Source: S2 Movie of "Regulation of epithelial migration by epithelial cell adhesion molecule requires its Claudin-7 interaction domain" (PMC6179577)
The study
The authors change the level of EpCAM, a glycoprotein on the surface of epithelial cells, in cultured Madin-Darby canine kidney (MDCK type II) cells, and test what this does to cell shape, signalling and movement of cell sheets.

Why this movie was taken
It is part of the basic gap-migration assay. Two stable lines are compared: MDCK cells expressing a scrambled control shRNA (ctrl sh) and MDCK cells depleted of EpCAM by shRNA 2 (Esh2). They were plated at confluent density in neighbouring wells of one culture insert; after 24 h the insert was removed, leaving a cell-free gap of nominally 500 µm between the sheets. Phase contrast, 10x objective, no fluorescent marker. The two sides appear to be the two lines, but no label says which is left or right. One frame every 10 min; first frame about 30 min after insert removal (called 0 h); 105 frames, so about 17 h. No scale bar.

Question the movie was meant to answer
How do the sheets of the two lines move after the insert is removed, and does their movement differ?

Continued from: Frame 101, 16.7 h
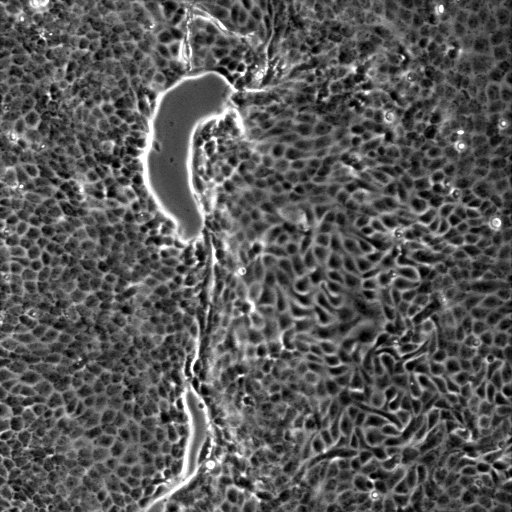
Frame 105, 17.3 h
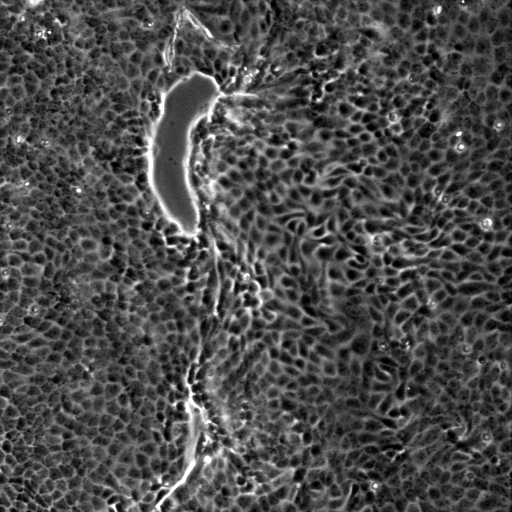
The sheets are close to closing the gap but have not sealed it when the movie ends. The upper pocket's apex moves gapward by over half a cell width while its crease persists. The ridge below breaks up into a blurred patch, so that fold may be flattening or merging into the layer. The lower pocket narrows from both sides to a thin sliver, and its upper end seals over about one cell width.

The joined border is no longer neutral: its middle bows toward the right sheet by about half a cell width, and compact, bright-edged cells gather beside it. The left may push there, since its cobblestone interior advances about a quarter of a cell width. Right cells near that border also circulate locally, so some stall or move back slightly; the bowing could come from that turning flow as well as from the left.

Most contorted cells in the lower right sheet shorten, while curved ones appear higher behind the lobe, so strain relocates again. The pale patch disappears by 17.0 h, making a stable dome unlikely.

Overall, the right sheet moved faster early and covered more of the gap, with more internal deformation, but its speed advantage faded as the sheets met. Without line labels, this difference cannot be assigned to EpCAM loss.

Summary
Two MDCK sheets close a bare gap by collective migration: cells crawl on the substrate while junctions pass forces to their neighbours. From 0 h the right sheet advances faster. Its straight border breaks into a finger (3.7 h) and a second bulge, which merge into one broad lobe (8.5 h). Its interior deforms repeatedly: long curved files appear, relax and reappear elsewhere (7.2–17.3 h), and cells below the finger turn in a swirl about eight cell widths across (7.2–8.5 h). Groups of cells therefore move at different velocities. The left sheet stays mostly cobblestone and advances through local bulges. Its uppermost bulge, fringed by a broad lamella, becomes the fastest border on either side (10.3–11.2 h).

From about 10.3 h, right interior cells outpace much of their own front, and by 13.2 h cells flatten against the rim, probably because the edge is restrained. The sheets first meet at the top, where the left's uppermost lamella reaches the right border at about 12.3–12.8 h, then at the pointed bulge from about 14.0–14.2 h, and that contact lengthens like a zipper. At 17.3 h an open pocket and a sliver remain. New junctions cannot be shown in phase contrast.

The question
The movie answers this partly. Both sheets move as coherent layers, and their movement differs. Between 0 and 7.2 h the right margin advances on average about twice as far as the left, and from 7.2 to 11.8 h about one and a half times as far. From about 12.5 h facing free borders advance at similar rates. The right's distance lead is never made up: the meeting line at the pointed bulge lies about three-fifths of the way across from the right's start (15.0 h). The right interior is also more deformed, most strongly near 7.8 h. Position along each border matters greatly. The sides are unlabelled here. In companion movies whose captions name the lines, the EpCAM-depleted lines are said to migrate faster than parental cells or than depleted cells given EpCAM back, and one sheet is likewise clearly faster. The right sheet is therefore probably Esh2, but this is inference from other work, not shown by this movie. Captions for EpCAM-overexpressing lines also report faster migration, so the effect of EpCAM level need not be one-directional. Packing already differs at 0 h, and this is one field of one experiment.

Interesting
1. Strain in the right sheet relocates while cells keep moving (7.2, 11.8, 15.0, 17.3 h). This could reflect travelling contractility or ERK waves, which pass from leaders to followers in migrating MDCK sheets (PMC8548211), or shear with neighbour exchange. I am confident of the pattern, not the cause: the swirl at 8.5 h fits shear, but over the whole sheet stretched cells coincide only weakly with places of strong shear. Traction microscopy with an ERK reporter, at matched densities, would test it.

2. The recess above the lobe folds shut with creases radiating from its apex (14.5–15.0 h), after the border between it and the upper contact shortens from about nine to five cell widths (12.5–13.8 h). A contractile actomyosin rim could pucker the sheet, but crowding from both walls fits too. I am moderately confident that the sheet is under tension there. Myosin imaging and laser cuts, watching for recoil, would separate these.

3. The contact keeps a bright seam (15.0 h), and its middle bows toward the right sheet by 17.3 h. The edges may overlap or stay raised, and the left may push harder or right cells may circulate away; all are tentative. Labelling each line, confocal E-cadherin imaging, and same-line pairings would test whether unequal EpCAM matters.

